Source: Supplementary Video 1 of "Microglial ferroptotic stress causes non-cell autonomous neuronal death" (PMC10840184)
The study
The authors apply inducers and inhibitors of ferroptosis, an iron-dependent cell death involving lipid peroxidation, to primary mouse microglia, astrocytes and neurones, and examine ALS spinal cord tissue and model mice.

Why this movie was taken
It compares RSL3 (a GPX4 inhibitor that induces ferroptosis) doses in live mixed cultures of microglia and astrocytes. Columns: control, RSL3 100, 200 and 500 nM, and RSL3 500 nM plus liproxstatin-1 (Lip1, a lipid radical scavenger). Rows: reduced C11-BODIPY (red); oxidised C11-BODIPY (green); microglia labelled with isolectin (magenta); lipid peroxidation, the oxidised:reduced ratio (yellow); Hoechst nuclei of both cell types (blue); merge of magenta, yellow and blue. Dyes were added 15 min before treatment. The printed clock runs from 00:30 to 10:00, most likely hours:minutes, so about 15 min per frame. The scale bar is probably 50 µm (given for the figure derived from this movie).

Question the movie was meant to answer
Does lipid peroxidation change under each treatment, and if so when, at which dose and in which cells?

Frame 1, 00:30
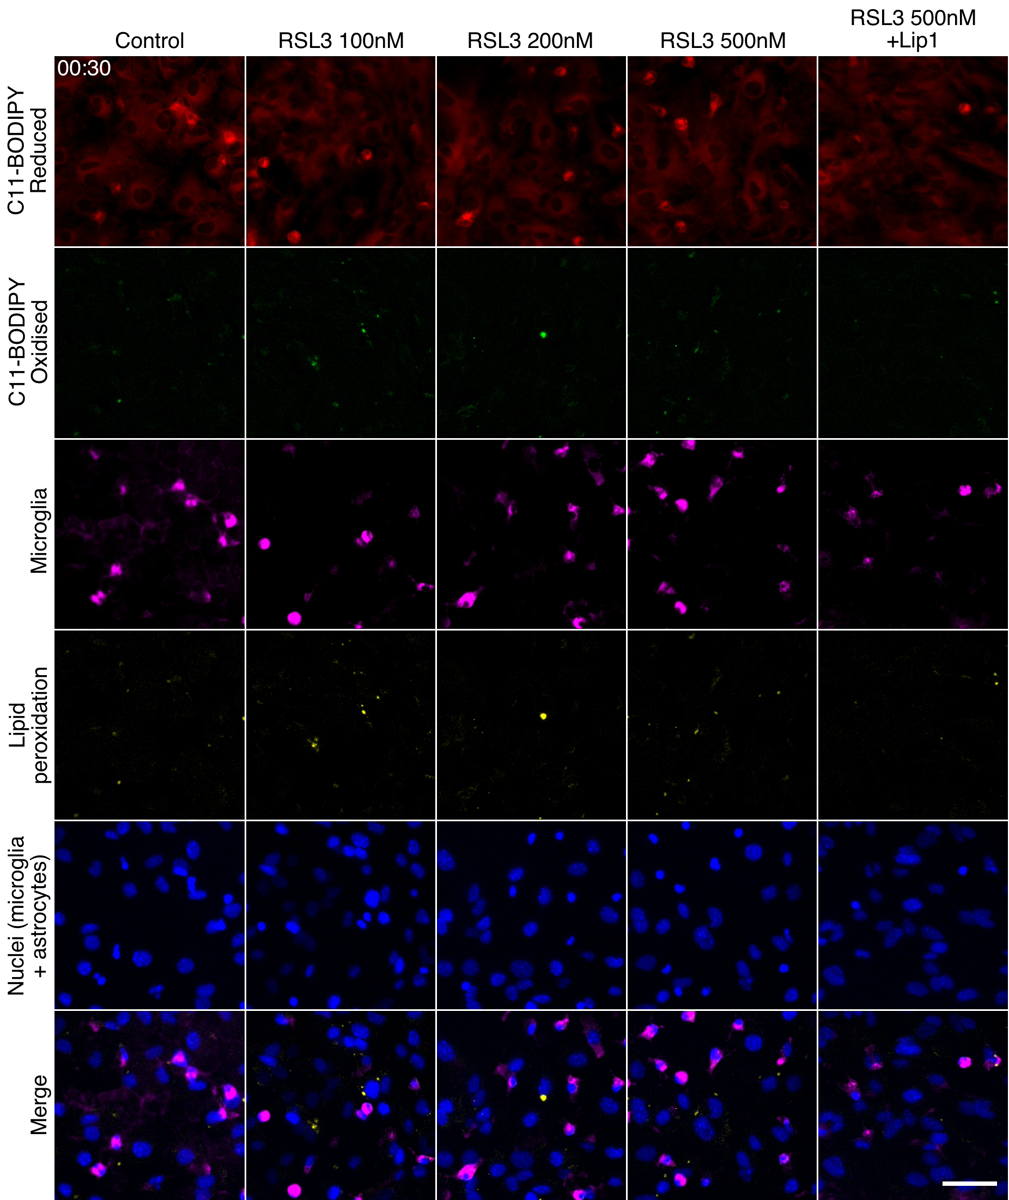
Microglia sit among a near-continuous layer of astrocytes, and at this point both appear to be holding lipid peroxidation in check. In cells generally, iron and oxygen constantly generate lipid peroxides in polyunsaturated membranes. GPX4 uses glutathione to reduce them to harmless alcohols before iron can split them into radicals that propagate the damage. RSL3 disables GPX4, while Lip1 traps the radicals directly, so the Lip1 column tests whether any later signal really depends on lipid radical chains.

C11-BODIPY partitions into membranes and is still mostly reduced: it fills the broad, flat astrocytes around their unstained nuclei and is brightest in compact cells, many of which match isolectin-labelled microglia, probably because rounded cells stack more membrane in the light path. Oxidised probe and its ratio are confined to scattered puncta in every column, control and Lip1 included, with no dose order. The brightest, at 200 nM, lies beside a nucleus without clear isolectin label, and could be an oxidised lipid deposit, a lysosome or a dying-cell remnant.

Nuclei, both large pale ovals (probably astrocytes) and small bright ones (many in microglia), look intact. If RSL3 has already engaged GPX4, remaining defences such as vitamin E and FSP1 are probably still absorbing the radicals.

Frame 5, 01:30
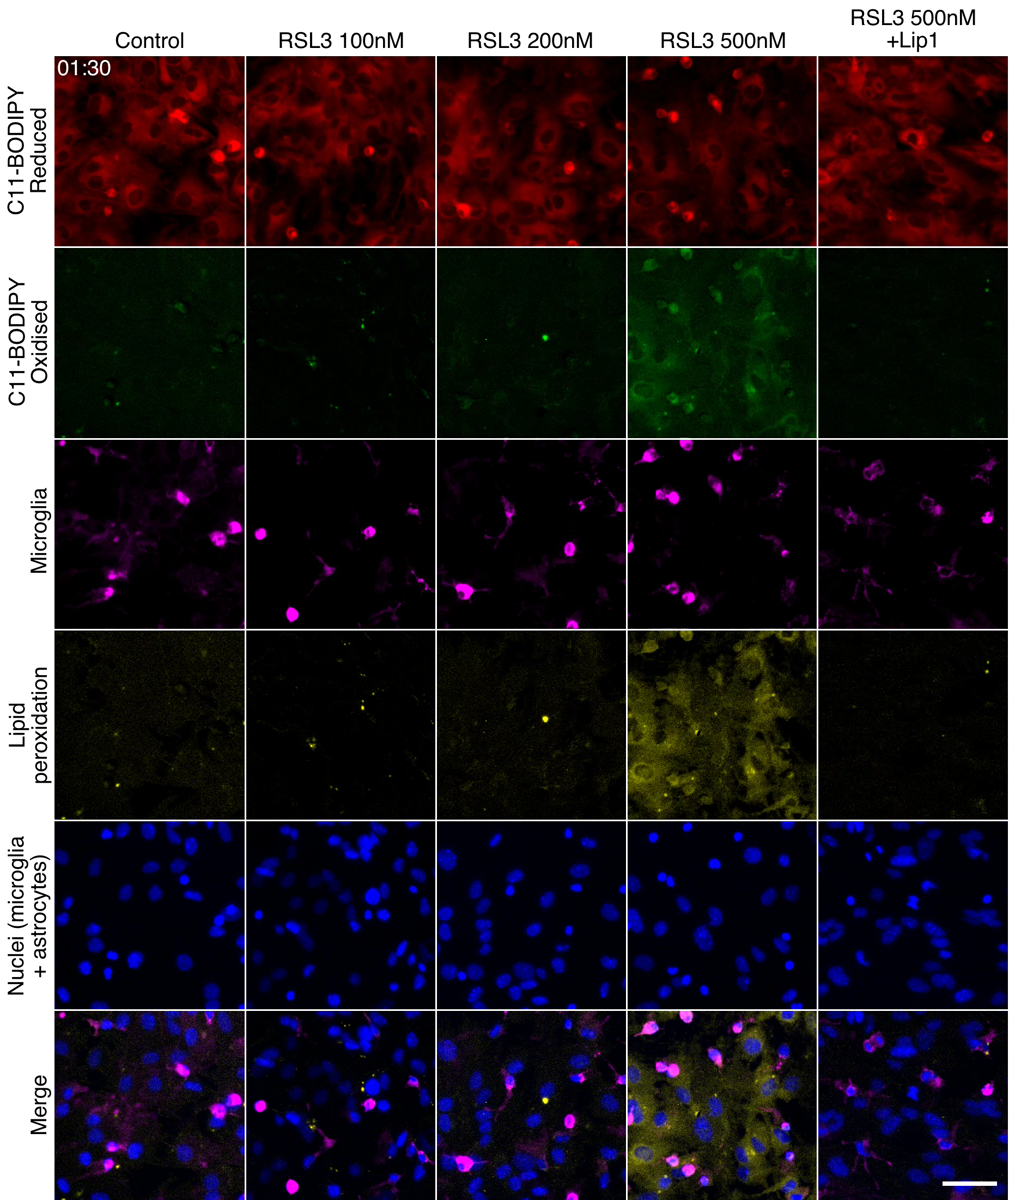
Microglia and astrocytes at 500 nM RSL3 are losing control of lipid peroxidation together. The oxidised:reduced ratio emerges diffusely at about 01:00 and roughly triples by 01:30, filling the broad astrocyte cytoplasm around dark nuclei. Isolectin-labelled microglia rise on the same schedule: their typical ratio matches the layer, five of eleven stand clearly above it, and one at the edge of the field lags. Some of their signal may come from astrocytes beneath. Reduced probe stops accumulating in these astrocytes while it keeps loading in the other cultures, as expected if incoming dye is being oxidised. With GPX4 blocked, peroxides probably built up until iron-driven radical chains outran the backup antioxidants, giving a lag and then acceleration. The rise is patchy across many cells rather than spreading from the old puncta, so those were probably not its source.

Cells given Lip1 with the same RSL3 dose stay dark despite loading reduced dye, supporting a dependence on lipid radicals. At 100 nM there is no diffuse rise, and the faint haze at 200 nM is no stronger than control, so remaining GPX4 activity probably still suffices there. Nuclei at 500 nM remain intact: this is oxidative stress, not yet visible death.

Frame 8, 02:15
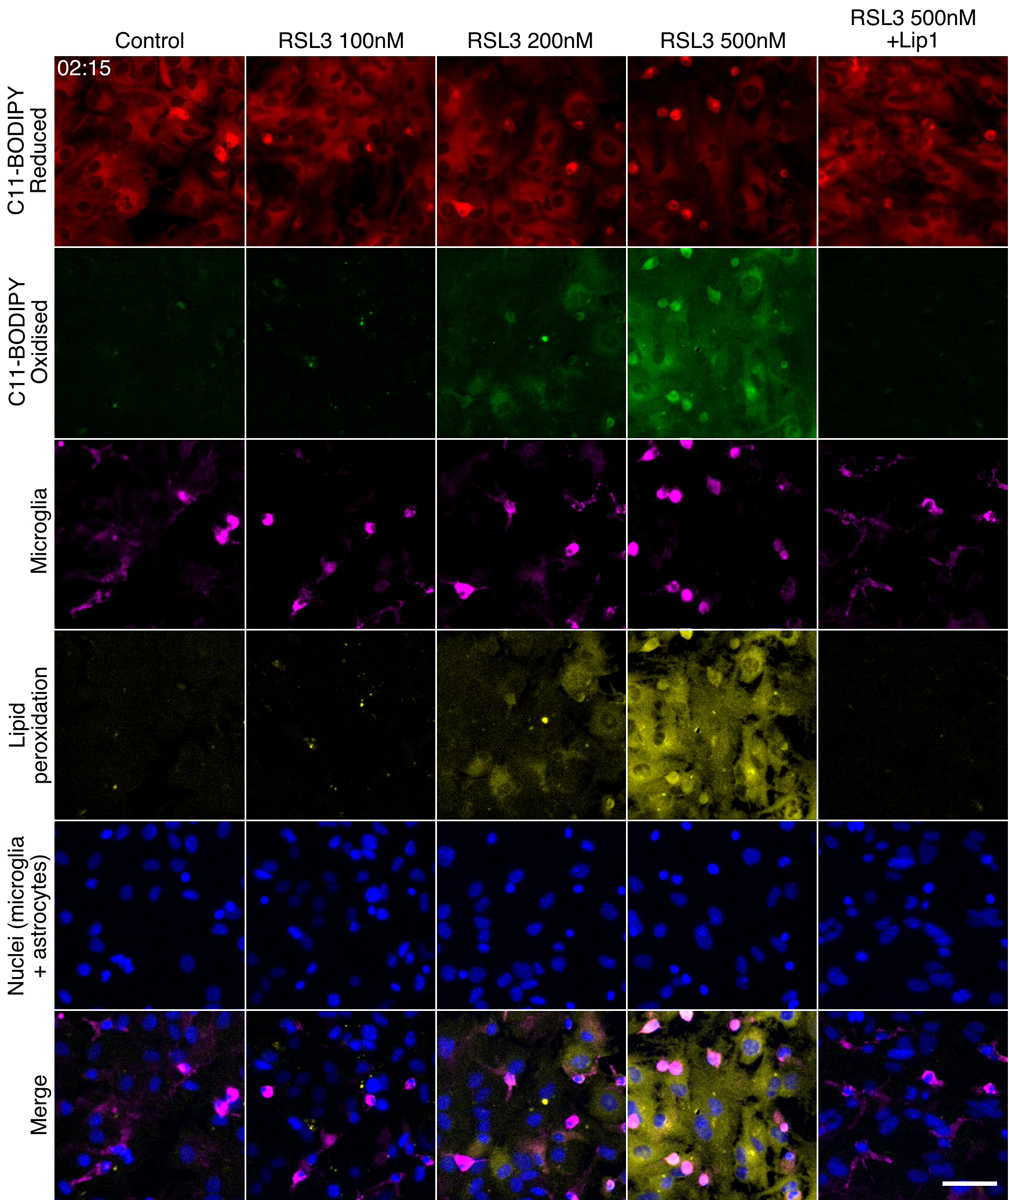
Cells at 200 nM RSL3 now also begin to lose control of lipid peroxidation, about 45 min after those at 500 nM, and both cell types are involved. From 01:45 the ratio rises in a few isolectin-free broad cells, probably astrocytes, and at the same time in flat, weakly labelled and process-bearing microglia, while most of the astrocyte layer stays dim. By 02:15 five of eight isolectin-labelled cells stand well above the layer. A lower dose probably leaves more working GPX4, so peroxides take longer to overwhelm the backup defences, and each cell gives way according to its own iron, lipid and antioxidant reserves.

At 500 nM both cell types keep brightening, microglia about a fifth above the layer. Their outlines change less per frame than in control or Lip1, and a process-bearing cell shortens towards a compact form. Microglia under Lip1 do the reverse, spreading from compact bodies into branched cells. Peroxidation may therefore be blocking process extension, although most 500 nM microglia were already compact at the start.

Cells at 100 nM still show only puncta, and Lip1 still blocks the rise. Nuclei remain intact throughout.

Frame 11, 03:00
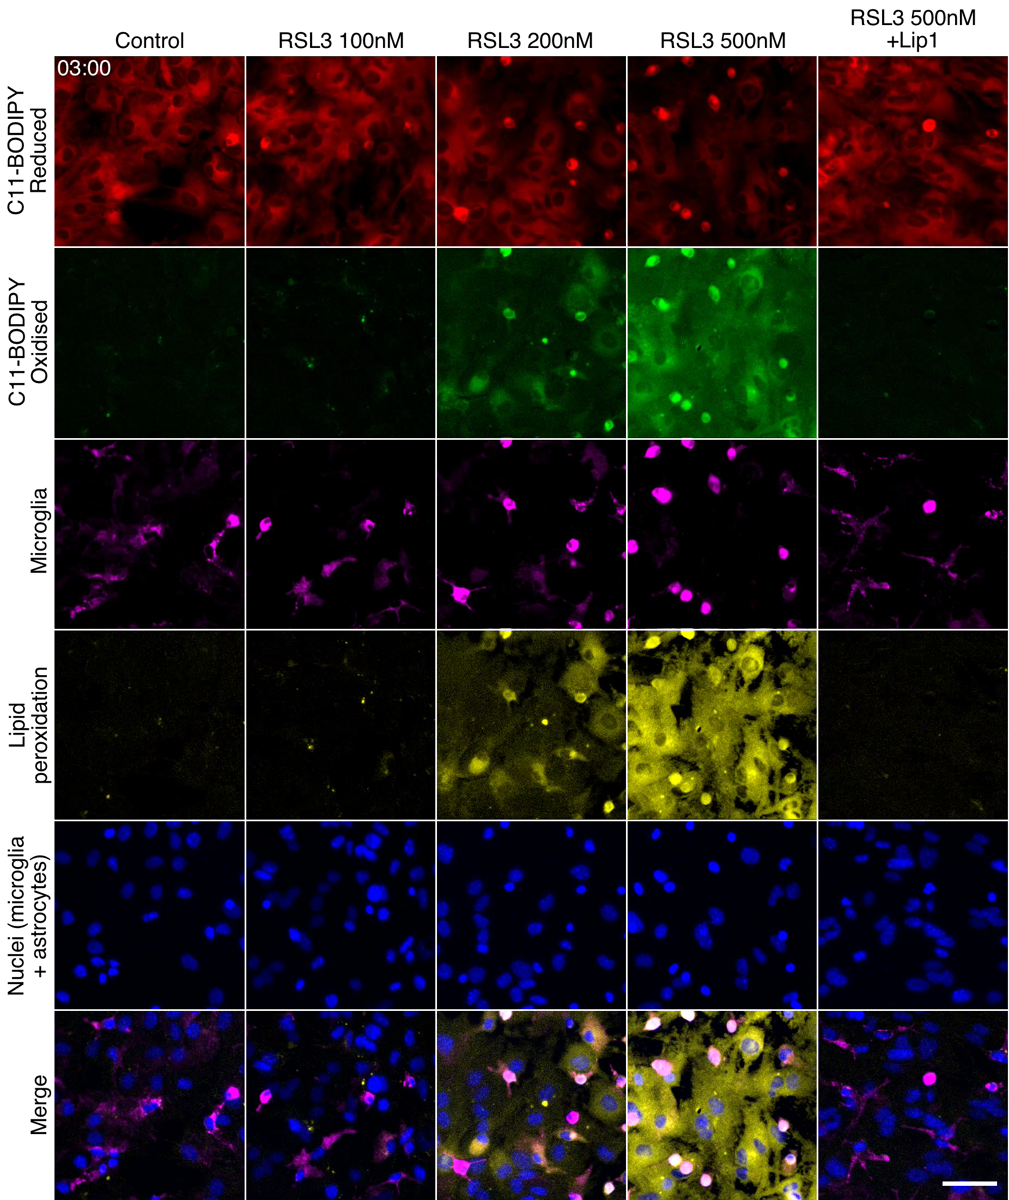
Astrocytes at 500 nM RSL3 are beginning to collapse. Between 02:45 and 03:00 a large, pale astrocyte nucleus beside two microglia becomes small and bright, the cell body turns lumpy and vesiculated in the reduced dye, and a gap opens where it had spread; others near the field edge change similarly. Control astrocytes also open a gap, but without nuclear condensation, so this is probably real injury. Death is likely but not proven. The two neighbouring microglia press together at the same moment, with separate nuclei, perhaps pulled by the collapsing astrocyte. Microglia are now the strongest ratio sources at this dose.

At 200 nM microglia pull ahead of astrocytes: labelled cells, including one with processes, typically carry more than twice the ratio of the layer, which shows only a weak general rise. Two strongly labelled microglia stay low and keep much reduced dye, so individual reserves differ, probably through iron load and antioxidants.

At 100 nM the first faint rise appears by 03:00, in two isolectin-labelled cells. One Lip1-treated microglial cell rounds up without any ratio rise, so rounding alone does not signify peroxidation.

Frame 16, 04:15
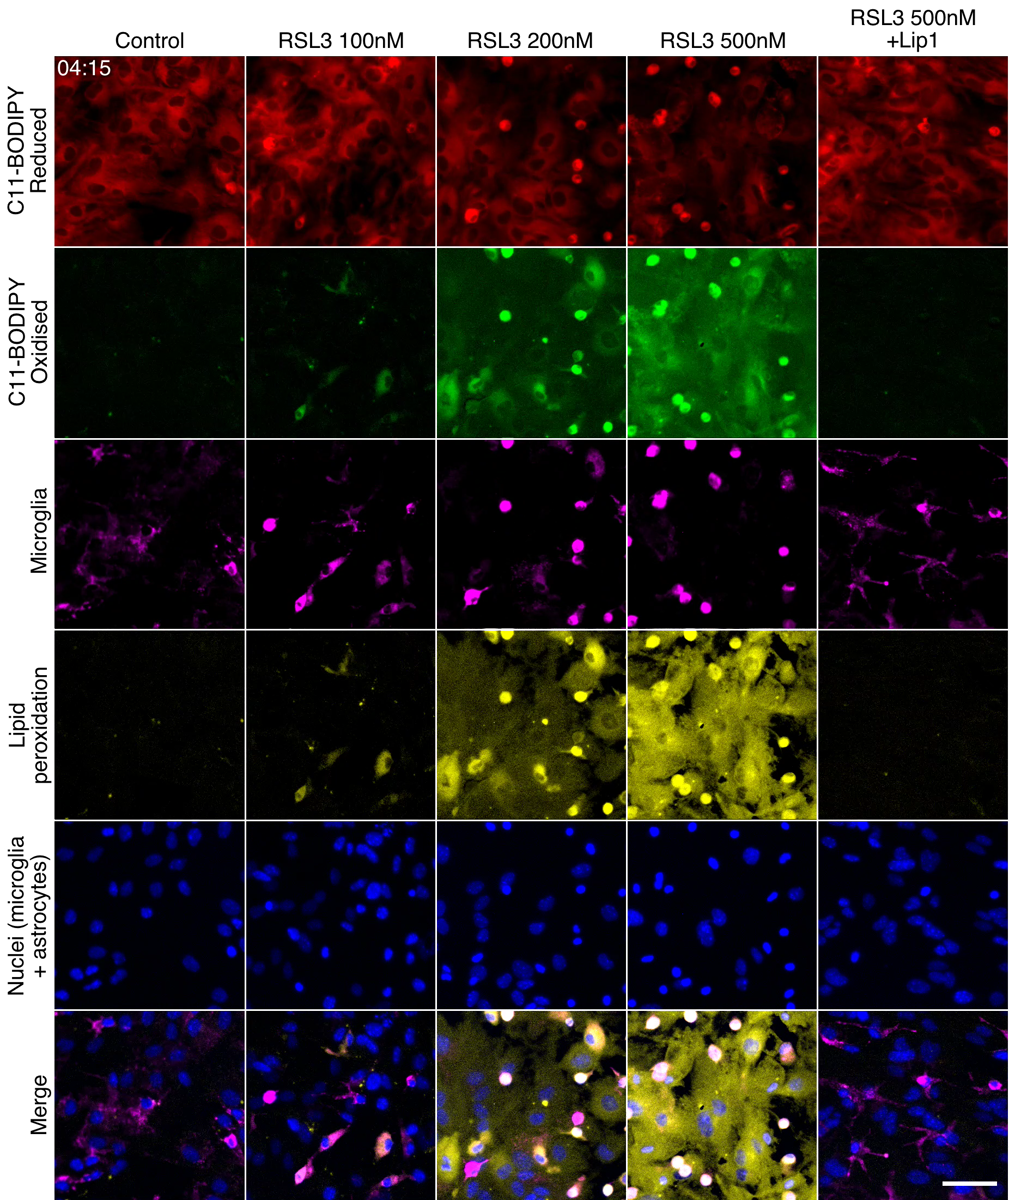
Astrocytes at 500 nM RSL3 go through a wave of nuclear collapse. At least four more large, pale nuclei abruptly shrink and brighten, one or two per frame between 03:15 and 03:45, each losing its chromatin spots, while the cell body becomes vesiculated or balloons into a sharply outlined sac. In one the nucleus halves in area within 45 min. Control, 200 nM and Lip1 astrocyte nuclei do not do this, so it tracks severe peroxidation and probably marks death, coming two to three hours after the ratio rose. The earlier gap narrows by about a third but stays open.

At 100 nM microglia are failing while the astrocyte layer still copes: the ratio climbs in several isolectin-labelled cells, elongated or broad, though a rounded one stays low. In isolated cultures microglia tolerate about a quarter of the RSL3 that astrocytes do (PMC9469838). Separately, an isolectin-free cell without ratio signal compacts and its nucleus shatters at 04:00–04:15, more like apoptosis.

At 200 nM a process-bearing microglial cell rounds up by 03:30 and stays round; one of the two resistant microglia edges above the layer, the other holds out. The rounded Lip1-treated cell begins re-extending processes, so rounding can be reversible when peroxidation is blocked.

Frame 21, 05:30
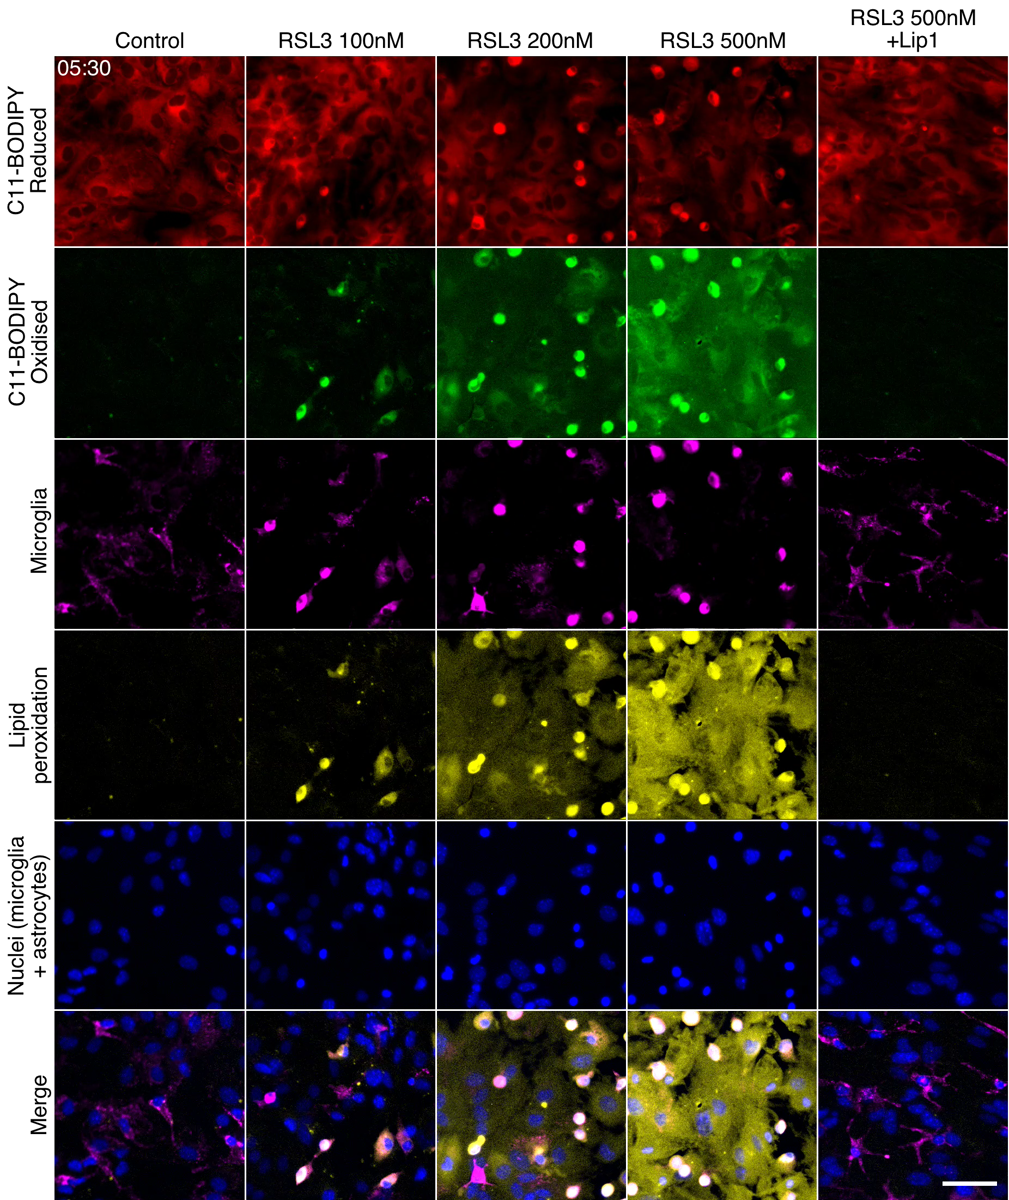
Microglia at 100 nM RSL3 are now failing well ahead of the astrocytes around them, which show no clear diffuse rise. The isolectin-labelled cells that had begun to oxidise grow brighter, and two neighbouring elongated ones become compact. A rounded cell and two process-bearing cells still hold a low ratio, so shape does not predict susceptibility. One of the latter extends to the shattered nucleus from 04:30 and by 05:00 lies over its dye-rich remains, probably clearing them; the nuclear fragments stay beside it, so uptake is not shown. Microglia that still control peroxidation can evidently still respond to damage.

At 200 nM, one of the two resistant microglia reaches the level of its oxidised neighbours by about 05:00. The other remains low and extends a process toward a bright, compact pair formed from adjacent oxidising cells, without visible engulfment.

Peroxidation signal is not strictly cumulative. The 200 nM astrocyte layer, an early broad cell and one rounded microglial cell dim, perhaps through lipid turnover, probe loss or bleaching; recovery is unproven.

At 500 nM the signal stays near plateau, the condensed astrocyte nuclei stay small, and few others follow, so the surviving astrocytes are more resistant. Control and Lip1 microglia keep branching without a rise.

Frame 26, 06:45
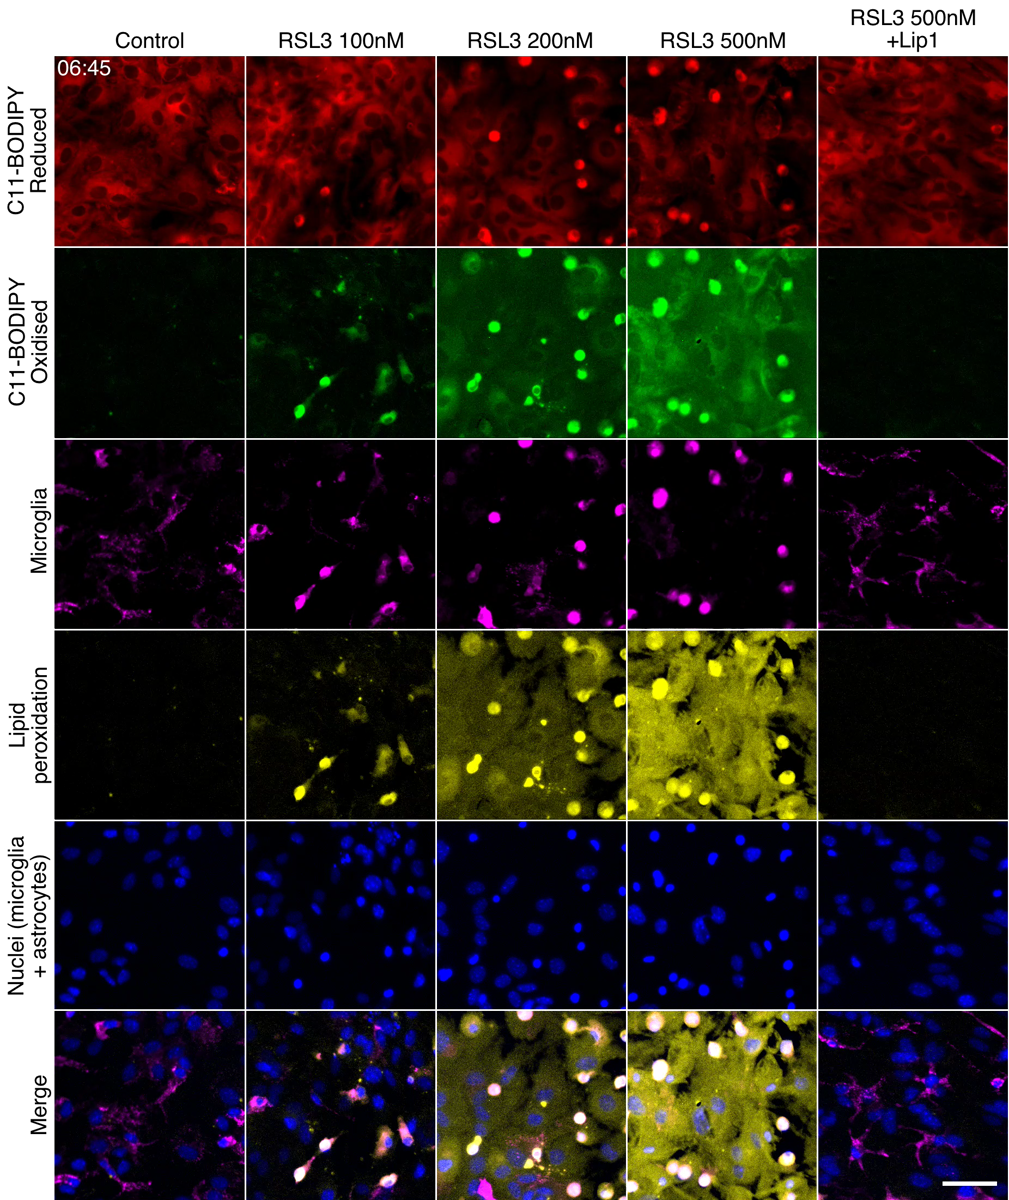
A peroxidising microglial cell at 100 nM RSL3 breaks up, the clearest sign yet that this dose can kill microglia. The isolectin-labelled cell near the shattered nucleus has drawn into a compact, bright body by 06:00; at 06:15 its nucleus splits into lumps and small beads, and by 06:30 a labelled piece has separated and drifts off. Nuclear breakup is not typical of ferroptosis, in which chromatin usually does not condense (PMC8313570), so a mixed or apoptosis-like end is possible. Another process-bearing microglial cell nearby begins to oxidise from about 05:45, while the initially rounded resistant cell spreads and shows little ratio signal.

At 200 nM a flat, weakly labelled oxidising cell also collapses. By 05:45 its signal has condensed into a ring around a small, round nucleus plus a separate nucleus-free piece with trailing puncta; the nucleus shrinks by about a fifth but stays whole. The last resistant microglial cell keeps a low ratio, withdraws its process from the bright pair and becomes more compact. The rounded microglial cell that had dimmed brightens again from 06:15, so its fall was not lasting recovery.

Peroxidation at 500 nM stays near plateau with no new wave of nuclear collapse; Lip1 and control cells stay dark and keep remodelling processes.

